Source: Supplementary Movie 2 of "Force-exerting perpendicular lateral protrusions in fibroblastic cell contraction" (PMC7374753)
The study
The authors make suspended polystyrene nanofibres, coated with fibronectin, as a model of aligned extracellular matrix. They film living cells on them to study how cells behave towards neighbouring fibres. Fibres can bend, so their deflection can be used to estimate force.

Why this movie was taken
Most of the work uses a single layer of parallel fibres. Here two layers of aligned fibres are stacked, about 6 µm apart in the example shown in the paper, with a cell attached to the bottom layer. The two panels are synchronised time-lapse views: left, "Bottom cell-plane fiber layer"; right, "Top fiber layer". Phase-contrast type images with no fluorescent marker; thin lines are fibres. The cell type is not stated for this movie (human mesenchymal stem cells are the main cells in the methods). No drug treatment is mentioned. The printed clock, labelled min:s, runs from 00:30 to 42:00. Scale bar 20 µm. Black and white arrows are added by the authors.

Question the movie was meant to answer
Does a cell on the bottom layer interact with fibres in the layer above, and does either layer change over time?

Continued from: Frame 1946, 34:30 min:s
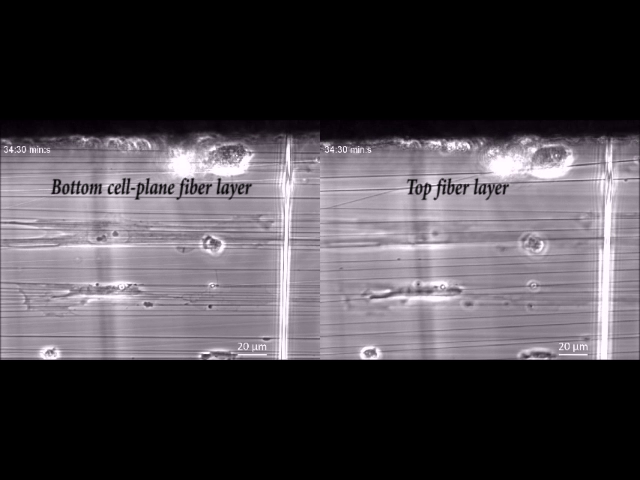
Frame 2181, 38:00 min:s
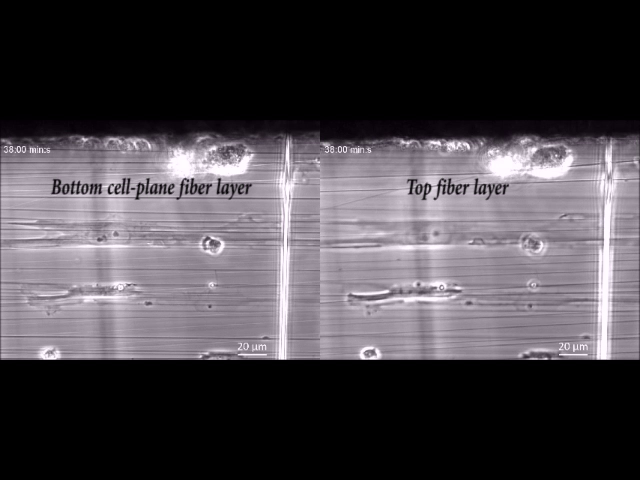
The central cell resumes growing its process near the upper fibres and begins to let go below. The forked tip merges into one dark end by 35:00, then lengthens fairly steadily to 38:00, gaining roughly 10–14 µm at about 4 µm/min while the body stays put. It ends thick and blunt, crisp in the top plane and lying along a top fibre, which fits actin assembly guided by that fibre, with adhesions probably keeping pace. Beneath it the lamella shrinks to a small ragged patch. Between 37:00 and 38:00 the patch pulls off the outermost bottom fibre, and that fibre moves away from the cell by about 1 µm all along its visible length. Such recoil shows that the cell had been holding the fibre under load, and that protrusion and grip are shifting from the bottom layer to the upper process.

The dark lobe beside the rounded cell travels about 20 µm along the neighbour's edge toward its nucleus, at about 6 µm/min, becoming sharp in the top plane by 37:00–37:30. The neighbour therefore probably made it, repeating the path of its first ruffle.

On the upper fibres, the sheet coming from beyond the support strand advances over the neighbour's outer margin, its edge arched and crisp in the top plane by 38:00, while the neighbour's own front draws back a few micrometres.

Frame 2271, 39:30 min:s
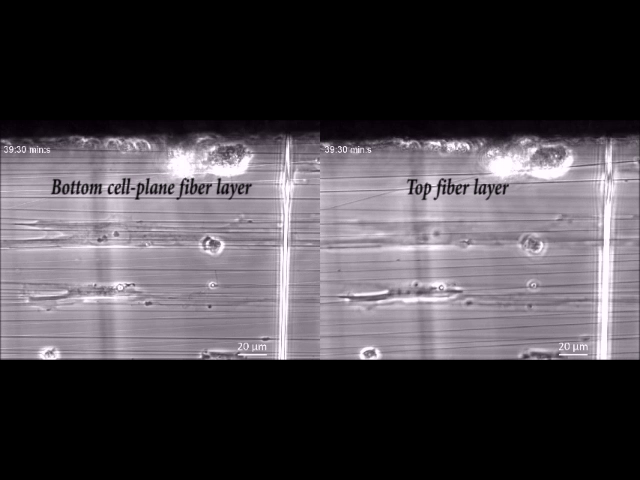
The central cell keeps extending its process along the line of a top fibre, gaining about 5–6 µm at roughly 4 µm/min, close to its earlier pace. Its blunt end becomes a fine taper that is crisp in the top plane, while the body stays put. This fits continued actin assembly guided by the fibre, with the tip thinning as it advances. Meanwhile the ragged patch on the lower strands shrinks, mostly by 38:30, to a small dark remnant on the next bottom fibre in. The outermost bottom fibre, now free, moves another 1 µm away and settles by about 39:00, some 2 µm from where it lay at 37:00. The cell is giving up its bottom grip while it grows along the top. The top fibre under the process does not bend further, so growth along it is clearer than new pulling on it.

The neighbour's inward-moving ruffle rears up at 38:30 as a sharp, dark hook in the top plane. It breaks into faint branches by 39:00 and gathers into a compact fold by 39:30, several micrometres nearer the nucleus, probably collapsing and reforming as actin turns over.

The arched edge on the upper fibres over the neighbour's outer margin loses sharpness at 38:30 but stays in place and creeps a few micrometres nearer the neighbour's nucleus. It persists, as a process spread along fibres would.

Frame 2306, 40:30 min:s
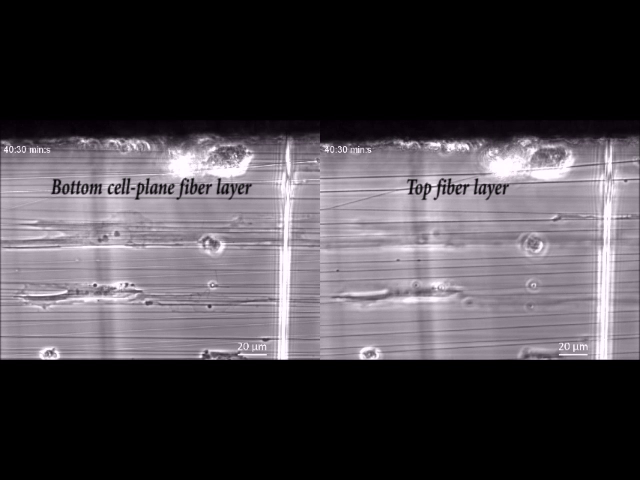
The central cell lets go of a second bottom fibre while still extending its upper process. At 40:00 the lamella remnant is a small pointed wedge on that fibre; by 40:30 the wedge has narrowed and drawn back toward the cell. The fibre moves away from the cell by about 1 µm, as elastic recoil would carry it once a held membrane gives way. Refocusing at 40:00 sharpens both sets of fibres and blurs the cell in the top plane, but the fibre keeps moving afterwards with focus steady. Between 40:00 and 40:30 the process tip also gains about 4–5 µm along the line of a top fibre while the body stays put, which supports continued actin assembly guided by that fibre.

Over the neighbour's outer margin, the refocus reveals the upper-layer process clearly: a dark lobe lies on one top fibre, and a thick, beaded sheet between two top fibres runs back from it to the support strand and continues beyond. Its edge was already there at 39:30, so it is one process reaching in from beyond the strand, more likely a cell on the upper layer than material coating a fibre. The neighbour's compact ruffle becomes a faint oblique fold several micrometres nearer the nucleus. No top fibre clearly bends.

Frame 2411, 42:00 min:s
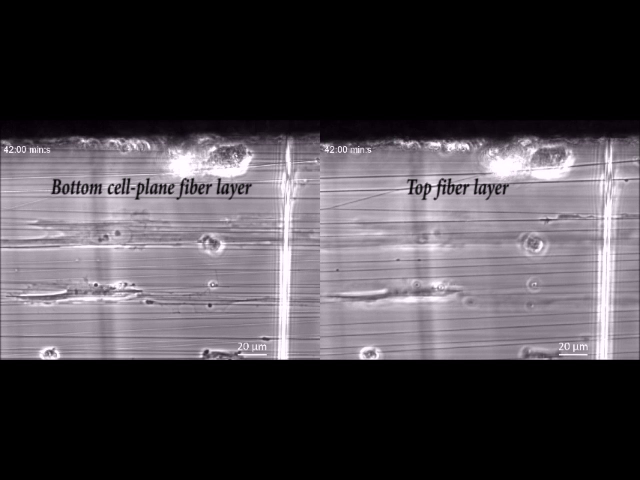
A process from beyond the support strand is still growing along the top fibres over the neighbour's outer margin. Its crisp dark tip moves steadily toward the neighbour's nucleus, about 6–8 µm at 4–5 µm/min, while the thick, beaded line behind it lengthens rather than shortening. The tip changes from a lobe to an angled, then spiky end, as expected of actin assembly guided by a fibre. Because the line runs back across the strand to a sheet on the same top fibres, the process most likely belongs to a cell living on the upper layer outside the field. No top fibre clearly bends under it, so guidance is better supported than pulling.

Near its nucleus, the neighbour raises an arched ruffle by 41:30, faint in the top plane, which flattens by 42:00.

The central cell's upper process becomes slimmer and straighter and gains only about 3 µm, roughly half its earlier pace. The second bottom fibre finishes moving away by about 41:30, roughly 2 µm from where it lay at 39:30, and the lower strands nearest the cell carry only a narrow, ragged margin. The cell has therefore shed two outer bottom fibres while still lying along the upper layer.

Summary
Cells on suspended, fibronectin-coated fibres generally grip through integrins, push membrane out with actin and pull with myosin II; none of these molecules is labelled here. The central cell begins flat on the bottom layer (00:30). Its ruffling edge sprouts finger-like "twines" (06:30), and a forked projection then sharpens in the top plane (09:30). From 10:30 to about 12:30 a top fibre is drawn 2–3 µm toward the cell and stays displaced, while the far margin withdraws and the body gathers into a compact lens. The cell then extends a process along a top fibre (15:30–17:30), which shortens as a bottom lamella advances steadily at about 2–3 µm/min until about 30:30. A brief upper probe (28:00–30:00) precedes a lasting upper process that grows, with pauses, to the end. As it grows, the lamella shrinks and lets go of two bottom fibres, which move about 2 µm away (37:00–41:30). The dense body shifts only several micrometres, but the cell's rear edge draws in by some 20–30 µm. The neighbour carries ruffles along its edges and spreads a lamella until it meets a process coming in on the top fibres from beyond the support strand.

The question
Largely answered. The cell on the bottom layer very probably does interact with the layer above: a projection becomes crisp in the top plane at 09:30–10:00, and a top fibre is then pulled toward the cell and, wherever it can still be followed, held to the end without full recoil. The authors' labels agree, but they also guided where I looked. Later upper processes (15:30–17:30, 28:00–30:00, 30:30–42:00) support continued use of the top layer. Both layers change: the captured top fibre stays displaced by roughly 1–3 µm, and two outer bottom fibres are released late, which shows that they had been under load. Another top fibre moves about 2 µm toward the neighbour (20:30–26:00) with no visible holder. Sharpness in one plane is indirect evidence of height, adhesion is unlabelled, the images skip from 07:30 to 09:30, and refocusing at 40:00 limits late comparisons of sharpness.

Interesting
1. A ruffle appears to run almost the whole visible length of the neighbour in one direction, past the nucleus, covering about 120 µm at roughly 6 µm/min (01:00–22:00, across the two-minute gap). A second follows the same path (32:00–42:00), while ruffling on the far edge travels the other way. This could be an actin wave circulating round the cell, as the authors name in another movie, or bulk membrane flow. I am confident of the movement, not its cause. In fibroblasts, circular dorsal ruffles propagate at similar speed with or without myosin inhibition [PMC3080874]; imaging actin and membrane here, with Arp2/3 or myosin inhibition, would test both ideas.

2. The central cell releases two bottom fibres just as its upper process lengthens at about 4 µm/min. It may be transferring its grip from one layer to the other, or the lamella may simply be retracting at the end of its cycle. Confident of the release, less so of the link. Labelled paxillin in both planes, and cutting the upper fibre by laser, would test it.

3. The neighbour's lamella stops and draws back slightly after meeting the process on the upper fibres (33:00–38:00). This could be contact inhibition across a gap of a few micrometres, or chance. Low confidence. Repeated encounters with membrane labels and confocal height would tell whether the cells touch.

